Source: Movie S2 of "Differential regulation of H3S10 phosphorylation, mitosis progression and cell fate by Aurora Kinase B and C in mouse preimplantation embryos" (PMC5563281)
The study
The authors raise, lower or mutate the mitotic kinases AurkB and AurkC in part of early mouse embryos by injecting mRNA or siRNA, then follow cell division and later development.

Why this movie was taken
It tests a mutant AurkC (AurkC-KD, T171A and T175A) designed to lack kinase activity. Its mRNA was injected into one blastomere of a 2-cell embryo together with H2B-GFP and Securin-mCherry mRNAs; the other blastomere was not injected. Green is H2B-GFP, marking the chromosomes of the injected blastomere and its descendants, over a grey transmitted-light image. Securin-mCherry (red) is not obvious in the frames checked, so it may not be displayed. Single panel, filmed over the period of the 2- to 4-cell division. The printed clock runs from about 33300 to 77400 s (about 12 h), about 15 min per frame over 50 frames. The printed scale is marked 0 to 100 µm.

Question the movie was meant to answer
How do the chromosomes and the cell body of the blastomere expressing AurkC-KD behave over time, compared with the uninjected part of the embryo?

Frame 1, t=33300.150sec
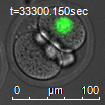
This is a two-cell mouse embryo inside its zona pellucida, with two large sister blastomeres pressed together along a broad contact. The small refractile body in the cleft at one end of that contact is probably a polar body. The identity of the other bright bodies along the contact is less clear.

At the next division, each blastomere should condense its chromosomes, attach them to a spindle, separate the sister chromatids and cleave in two. From other work, AurkB and AurkC act as the kinase of the chromosomal passenger complex. At centromeres it corrects faulty microtubule attachments and supports the spindle checkpoint; later, at the midzone, it helps cytokinesis. AurkC-KD might occupy that complex without phosphorylating its targets, so segregation, cytokinesis or both could fail. The uninjected sister provides a control within the same embryo, although its chromosomes are unlabelled and only its cell shape can be followed.

Both blastomeres are still in interphase, or at least undivided. In the injected one, H2B-GFP fills a single round nucleus about 20 µm across, with no condensed chromosomes or metaphase plate; the signal is too bright to judge finer chromatin texture. Both cells have smooth, rounded outlines with no furrow, so AurkC-KD has produced no visible defect before mitosis.

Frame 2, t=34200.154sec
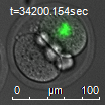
The injected blastomere has entered mitosis: within one 15-minute interval its nuclear envelope has probably broken down, putting it in prometaphase. H2B-GFP no longer fills a smooth sphere but marks a compact, irregular clump roughly 15 µm across, as expected of condensed chromosomes drawn together. The best evidence for breakdown is the faint H2B-GFP haze now spread through this cell's cytoplasm and absent from its sister; unbound histone held in the nucleus would escape once the envelope opened.

AurkC-KD therefore has not prevented mitotic entry or gross chromosome compaction, though endogenous AurkB may still be supporting both. The clump has ragged edges and no clear plate, which is normal this early and not yet a sign of failed alignment. Microtubules are probably starting to capture kinetochores, the step where defective error correction would first matter.

Neither blastomere has a furrow. The uninjected sister looks unchanged, but its unlabelled chromosomes leave its cell-cycle stage unknown.

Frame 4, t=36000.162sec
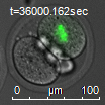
The injected blastomere is gathering its chromosomes toward a spindle equator, moving from prometaphase toward metaphase. Over 30 minutes the H2B-GFP mass changes from a compact clump to an elongated bar, roughly 20 µm long and under 10 µm wide. It lengthens first, then narrows, as expected if bipolar microtubule forces are pulling paired kinetochores into a plate seen nearly edge-on. The spindle is unlabelled, so its bipolarity is inferred.

AurkC-KD therefore has not abolished gross chromosome congression. The plate is still uneven, with a kinked outline and fuzzy signal along its flank. Some chromosomes may be unaligned, perhaps because attachment errors are not being corrected, but an ordinary late prometaphase or a slightly tilted plate would look similar.

The chromatids have not separated and no furrow has formed, so neither segregation nor cytokinesis has yet been tested. The uninjected sister also remains undivided and provides no timing comparison yet.

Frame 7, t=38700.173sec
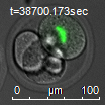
The uninjected sister has divided, while the injected blastomere is still in metaphase with its chromatids together. The sister was one smooth cell until the last 30 minutes. A curved boundary then appeared across it, and now two rounded, partly overlapping daughters lie beside the injected cell, with the probable polar body displaced among them. The sister's cleavage machinery therefore worked, although abscission cannot be judged.

In the injected blastomere, the H2B-GFP bar has narrowed and lost most of its fuzzy flank, so most chromosomes have probably congressed. This weakens my earlier suggestion of unaligned chromosomes. The plate is now bent, perhaps from uneven spindle forces or a changed viewing angle, but it has not split into two masses.

This cell has spent about 75 minutes in mitosis, not clearly long for this division. Because the sister's mitotic entry was unseen, its earlier cleavage could reflect ordinary asynchrony as well as delayed anaphase caused by AurkC-KD.

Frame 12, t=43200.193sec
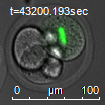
The injected blastomere is being held in metaphase: its chromosomes are well aligned, but it has not entered anaphase about 150 minutes after nuclear envelope breakdown. Within the first 30 minutes of this interval the bent H2B-GFP plate straightens into a bar about 19 µm long and 6 to 7 µm wide, then stays single to the end. The spindle has probably balanced its forces across the plate, so the earlier bend was not a lasting defect.

In other work this second mitosis reaches anaphase about an hour after envelope breakdown, with medians of 57 to 77 minutes [PMC5575289]. However, in this study's control movie a blastomere carrying H2B-GFP and Securin-mCherry took at least 150 minutes, and its uninjected sister had already cleaved. The hold is therefore long, but not yet clearly an effect of AurkC-KD: reporter load, imaging stress or ordinary asynchrony could still account for it. If it lasts, the spindle checkpoint may be restraining APC/C because a few attachments are faulty, although losing Aurora activity should weaken that checkpoint.

The uninjected daughters remain separate, settling against each other, which supports completed cleavage.

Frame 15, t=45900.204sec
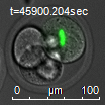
The injected blastomere remains held in metaphase, now about 195 minutes after nuclear envelope breakdown. H2B-GFP still marks one compact bar, with no separated masses and no furrow, and the haze of free histone in the cytoplasm suggests that no nucleus has reformed. The cell has therefore neither entered anaphase nor slipped out of mitosis, so APC/C is probably still restrained and cohesin still holds the sister chromatids together. The plate turns slightly within the cell without breaking up, as if the whole spindle were pivoting while keeping its forces balanced.

The hold is now longer than in the study's control movie, so a real delay is becoming likelier than asynchrony. In that control, Securin-mCherry fell steadily before anaphase, so the reporter by itself need not block division, although the dose in this cell is unknown. The hold also argues against complete checkpoint loss if the checkpoint is what maintains it.

The uninjected daughters remain two cells. The one nearer the probable polar body has shifted or spread past it toward the injected cell, consistent with ordinary post-cleavage rearrangement.

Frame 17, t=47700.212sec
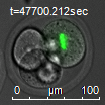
The injected blastomere is still held in metaphase, about 225 minutes after nuclear envelope breakdown. H2B-GFP marks a single plate about 17 to 20 µm long, with no second chromatid mass, no furrow and no reformed nucleus. Its persistence through another half hour suggests that cyclin B-Cdk1 activity remains high and most sister chromatids are still joined.

The plate tilts back slightly and its flank facing the cell's larger, outer side looks a little softer. A small turn of the spindle would explain this. In other cells, long metaphase holds lead to uncoordinated loss of cohesion and scattered chromatids [PMC3149067], but no chromosome has clearly left this plate, so there is no good evidence of that here.

The uninjected daughters stay separate and hold their positions, so the contrast within the embryo is now between a finished cleavage and a stalled mitosis. What sustains the stall is unresolved. In other work the checkpoint of 2-cell mouse embryos is inefficient, although a strong spindle poison still arrests them [PMC10965688], so a checkpoint block would need a substantial attachment fault or another restraint on APC/C.

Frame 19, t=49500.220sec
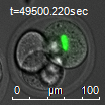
The injected blastomere is still held in metaphase, about 255 minutes after nuclear envelope breakdown, with no anaphase and no attempt at cleavage. H2B-GFP marks one straight plate of nearly unchanged length. The soft edge noted half an hour ago has become smoother, so it was probably a small spindle turn or some chromosomes shifting about the equator, not chromatids starting to scatter. Cohesion therefore still appears to be resisting spindle pulling along most of the plate.

The plate's stability suggests that AurkC-KD has left the spindle able to hold chromosomes in balance, while the step that releases them stays blocked. Fine attachment errors, such as one kinetochore bound to both poles, would not show at this resolution and could coexist with this neat alignment.

The uninjected daughters remain separate and keep their arrangement; the embryo's slight drift as a whole is not a response of the cells.

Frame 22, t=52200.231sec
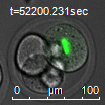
The injected blastomere stays in metaphase, now about 300 minutes after nuclear envelope breakdown. H2B-GFP still marks one compact plate of about the same length, and free histone remains spread through an undivided, smoothly rounded cell. There is still no sign of slippage, in which cyclin B slowly runs down and chromosomes decondense without segregating. Cyclin B synthesis is therefore probably keeping pace with its loss, with APC/C largely restrained.

The plate tilts a few degrees, as a slight spindle pivot would produce. A small bump appears on its flank facing the sister's daughters and is gone 15 minutes later; this could be one chromosome oscillating or a change in viewing angle, and is too brief to count as scattering.

The uninjected daughters remain separate with no new division, so they add no information about what holds their neighbour in mitosis.

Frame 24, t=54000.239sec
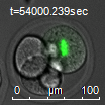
The injected blastomere is still in metaphase about 330 minutes after nuclear envelope breakdown, and its chromosomes may be slightly less tightly aligned. The H2B-GFP plate stays about 19 µm long and swings back by roughly 8 degrees, undoing the last tilt. Over the half hour it broadens modestly, from about 7 to 8 µm, and its flanks become uneven, with a faint fringe toward the sister's daughters. Some chromosomes may be oscillating about the equator, or the plate may have tilted relative to the view. Cohesion fatigue, the gradual loosening of chromatids under spindle pull, is also possible, but no chromosome has clearly left the plate and an earlier softening reversed, so this needs to persist before it counts.

No paired chromatid masses separate and no furrow forms, so this is not anaphase; the haze of free histone also shows no sign of re-entering a nucleus. The uninjected daughters remain separate and undivided.

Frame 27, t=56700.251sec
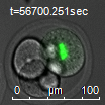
The injected blastomere remains in metaphase about 375 minutes after nuclear envelope breakdown, with its chromosomes tightening and then loosening slightly about the equator. The H2B-GFP plate, still about 19 µm long, narrows from about 8.2 to 7.5 µm over the first 30 minutes and its fringe toward the sister's daughters fades. In the last 15 minutes it is back to about 8.4 µm wide, with a fuller outer flank, while pivoting a few degrees. Such small, reversible changes fit chromosomes oscillating under spindle pull or the plate rocking relative to the view; they give no good evidence of cohesion fatigue, which would not be expected to reverse.

Microtubule forces therefore still balance across the plate, and most sister chromatids probably remain joined, with separase held inactive. Such stable alignment makes a gross attachment failure less likely, but leaves subtle attachment errors and another restraint on APC/C or separase, including excess Securin, as possible causes of the block. The injected cell stays round without a furrow, so cytokinesis remains untested, while the uninjected daughters remain separate and undivided.

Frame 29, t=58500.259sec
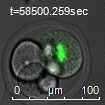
The injected blastomere is still held in metaphase, about 405 minutes after nuclear envelope breakdown, and nothing decisive has changed. H2B-GFP marks one plate about 20 µm long at nearly the same angle, inside a round cell with no furrow, and the free-histone haze still fills the cytoplasm. Spindle forces therefore remain roughly balanced and most sister chromatids are probably still joined.

In the last 15 minutes the plate's flanks become more notched, with a faint fringe on both sides. Some chromosomes may be shifting about the equator again. Because an earlier loosening reversed, this one alone is not evidence of cohesion fatigue, although repeated episodes would fit a plate under prolonged spindle tension. No chromosome has clearly left it.

The uninjected daughters stay separate and undivided; their shared drift with the injected cell is movement of the whole embryo.

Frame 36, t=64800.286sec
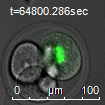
The injected blastomere is still in mitosis about 510 minutes after nuclear envelope breakdown, but its chromosomes now hold a looser plate. Over the first hour the H2B-GFP bar widens from about 8 to 11 µm and shortens slightly, with patchier signal inside. It then narrows only partly, to about 9 to 10 µm, with ragged flanks. Unlike the earlier episodes, this loosening has lasted over an hour.

Cohesion fatigue is therefore more plausible: prolonged spindle pull may be opening some sister chromatids, or poorly corrected attachments may be letting chromosomes drift off the equator. A plate rolling toward the viewer would also look wider and patchier, and the partial re-narrowing fits that at least as well. No chromosome has clearly escaped.

Anaphase has not started, since no two masses move apart and no furrow forms. The free-histone haze gives no sign of slippage into interphase. The uninjected daughters remain separate and undivided.

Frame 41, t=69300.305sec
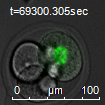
The injected blastomere no longer shows a compact edge-on metaphase plate, yet it has not entered anaphase about 585 minutes after nuclear envelope breakdown. The H2B-GFP mass changes little at first, then over the last 45 minutes or so widens from about 10 to 14 µm while staying about 19 µm long. Its signal breaks into clumps arranged as a ring around a dimmer centre, and the total chromatin signal falls by only about a tenth, so nearly the same chromatin is spread over a larger area.

The ring and the unchanged long axis fit a plate rolling toward face-on view, with chromosomes arranged as a rosette around the spindle axis. This now looks likelier than scattering, in which cohesion fatigue or failing attachments would carry chromatids toward the poles, though some loosening could accompany the turn. If the plate is face-on, the spindle axis lies close to the line of sight, and any anaphase would be hard to see as two masses.

Slippage is a third possibility, but the mass has no smooth nuclear border and free histone still fills the cytoplasm. No furrow appears; the uninjected daughters remain separate and undivided.

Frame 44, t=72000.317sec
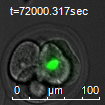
The injected blastomere has apparently left its long mitotic hold and begun to cleave, between about 615 and 630 minutes after nuclear envelope breakdown. For the first half hour it stays round while H2B-GFP spreads into a patchy field about 20 µm across, with a streak along one side. Then, within 15 minutes, a deep boundary crosses the cell and the chromatin becomes a bright, compact clump about 14 by 12 µm.

The boundary separates the chromatin-containing part from an overlapping outer part with only faint histone haze. If the plate had rolled face-on, anaphase along the line of sight would stack the daughters this way and hide the second chromatid set out of focus. APC/C would then have finally released separase, and AurkC-KD would have delayed rather than abolished division.

No second mass is visible, however, so the cell may have cleaved without segregating its chromosomes, leaving one part without chromatin. Cell collapse with chromatin condensation is also possible. The uninjected daughters remain separate.

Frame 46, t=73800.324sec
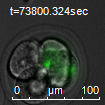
The injected blastomere now has H2B-GFP in both parts, so its chromatin has probably split into at least two groups. Within 15 minutes the main mass shrinks to a bright core 6 to 7 µm wide, with a dimmer fan reaching toward the outer side; it then fades and shifts toward the sister's daughters. A second, fainter patch appears in the outer part, nearly 30 µm away, and a weak band of histone signal extends from it across the body. This favours delayed, disordered segregation over cleavage that left one part empty, though no paired anaphase masses were seen moving apart.

Over the half hour the bright chromatin signal falls by about half while the diffuse signal rises by a similar amount, leaving the total nearly constant. Chromatin may be moving out of focus at opposite ends of a spindle seen almost end-on, or histone may be leaving fragmenting chromatin in a dying cell.

The cortex becomes deeply lobed and then smooths into an oblong outline, suggesting strong, irregular contraction, perhaps disordered cytokinesis. Neither mass looks like a re-expanded nucleus, and equal segregation cannot be judged. The uninjected daughters remain separate.

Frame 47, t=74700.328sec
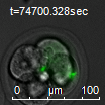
The injected blastomere now has its two H2B-GFP masses farther apart, about 35 µm instead of 30, while its cytoplasm is still changing shape. The inner mass becomes a compact streak in the cleft beside the sister's daughters; the outer one brightens and turns irregular, perhaps coming into focus. Persistence of both supports chromatin having split into at least two groups, but their unequal shapes and positions at the cell's edges do not establish normal anaphase.

Neither mass has expanded into a round nucleus. The large region between them has only histone haze, and a smooth, organelle-poor cap bulges from its granular cytoplasm. The cap's boundary does not run between the masses, so my earlier reading of two chromatin-containing cells is less secure. Cortical contraction may be pushing out a large bleb, in disordered cytokinesis or in a dying cell that is fragmenting; lysis is unlikely while the haze stays inside. The uninjected daughters shift but show no clear new division.

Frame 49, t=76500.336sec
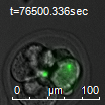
The injected blastomere is contracting into an irregular body with side lobes, rather than forming two ordinary daughters. Its smooth cap shrinks to a thin crescent within 15 minutes, as a bleb would when cortical actomyosin pulls it back. The granular cytoplasm then rounds into a body roughly 33 by 37 µm, well under half the cell's earlier projected area; a smooth lobe beside it carries very little histone haze, and a small new bulge appears at the opposite end.

The outer H2B-GFP mass now lies over that main body, more compact than before. The inner one is a round spot in the cleft, apparently outside the main body and perhaps in a small fragment. Their separation falls to about 29 µm, so anaphase-like movement is not continuing.

Small, dense masses without nuclear re-expansion fit pyknosis and fragmentation in a dying cell. Unequal segregation followed by failed cytokinesis, with the cortex blebbing instead of holding one furrow, would look much the same, and these frames do not choose between them. Retained haze argues against lysis. The embryo has turned somewhat, so part of this rearrangement may be a changed view, and I cannot judge new division among the uninjected cells.

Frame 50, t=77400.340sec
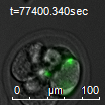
The injected blastomere is still contracting irregularly and, as the movie ends, has not formed two recognisable daughters. Its granular body lengthens to about 40 µm, and the bulge at the end opposite the earlier cap swells into a smooth crescent, so the cortex is blebbing at more than one place. That end carries more histone haze than the middle of the body. The outer H2B-GFP mass becomes an irregular cap at the body's edge, and the inner one fades and smears in the cleft. They stay about 30 µm apart, with no progressive anaphase separation and no round nucleus, though a focus change may explain some of this. Histone is retained, so the cell has probably not lysed.

About 12 hours after nuclear envelope breakdown, this AurkC-KD cell has aligned its chromosomes, kept them in a metaphase-like plate for roughly nine and a half hours and then left it abnormally. Failed cytokinesis after a disordered attempt at division and dying fragmentation both remain open, and one could lead to the other. The nearer uninjected daughter, free of histone signal, has become lobed, with a dark cleft; it may be starting its next division or being deformed by its neighbour. The study's control movie, with the same reporters, divides within about three hours, so the reporters alone are an unlikely cause of this block, though the dose here is unknown.

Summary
The embryo pairs a blastomere expressing AurkC-KD with an unlabelled, uninjected sister. Cell division requires chromosome condensation, attachment to a spindle, APC/C-driven chromatid separation and cleavage; Aurora kinases help correct attachments, sustain the checkpoint and complete cytokinesis. At 33300 s the injected cell had one round H2B-GFP nucleus. By 34200 s chromosomes had condensed and free histone filled the cytoplasm, marking probable nuclear envelope breakdown. A plate was forming by 36000 s and was narrow and straight by 43200 s. The sister cleaved between about 36900 and 38700 s. The injected cell stayed round and in a metaphase-like state for about nine and a half hours; its plate rocked and its width fluctuated, then widened more lastingly by 64800 s and opened into a ring of clumps by 69300 s, probably by rolling toward face-on view. Around 72000 s, about 10.5 hours after breakdown, its cytoplasm abruptly became lobed and the chromatin compacted. Two chromatin masses were seen from 73800 s, while half of the bright chromatin signal gave way to diffuse histone signal, without visible anaphase or rebuilt nuclei. By 77400 s it had blebbed at more than one place and formed no two recognisable daughters.

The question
The movie answers partly. The AurkC-KD blastomere enters mitosis and aligns most chromosomes, but then stalls undivided (45900 and 54000 s), whereas its uninjected sister has already cleaved by 38700 s. It leaves mitosis abnormally: its cytoplasm contracts and lobes at 72000 s, and separate, unequal chromatin masses lie about 30 µm apart at 77400 s without two recognisable daughters. The authors' caption calls this cytokinesis failure, which the ending fits, but the long hold before it is an equally clear defect, and death is not excluded. In the study's control movie a blastomere with the same reporters divided in under three hours, after Securin-mCherry had fallen, so reporters alone are an unlikely cause of a ten-hour delay. Securin is not visible here, so whether this cell degraded it is unknown. This is one embryo without a wild-type AurkC comparison of its own, and the sister's chromosomes are unlabelled, so lost kinase activity is not proven as the cause.

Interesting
1. The plate stays aligned for hours although Aurora loss should weaken the checkpoint, which in other work is already inefficient in 2-cell mouse embryos [PMC10965688]. Residual AurkB may sustain it, or something else may block APC/C or separase. The hold is clear; its cause is uncertain. Follow Securin-mCherry in this cell, image Mad2 at kinetochores, and inhibit Mps1: prompt anaphase would implicate the checkpoint, persistent arrest something downstream.

2. The plate widens late (64800 to 69300 s) into a ring around a dimmer centre, with nearly the same total chromatin signal and an unchanged long axis. A plate rolling to face-on view explains this best, and would also hide a later anaphase along the line of sight. Cohesion fatigue, in which prolonged spindle pull opens sister chromatids as in other long metaphases [PMC3149067], is still possible. Three-dimensional imaging of centromere pairs and spindle poles would distinguish them.

3. At 72000 s granular cytoplasm retracts from a smooth, organelle-poor outer region, after hours of roundness, and blebs follow at opposite ends. Sudden cortical contraction could signal disordered cytokinesis or mitotic death. The shape change is clear; its meaning is uncertain. Image active RhoA, a membrane marker, a caspase reporter and cyclin B, then test caspase or myosin inhibition.

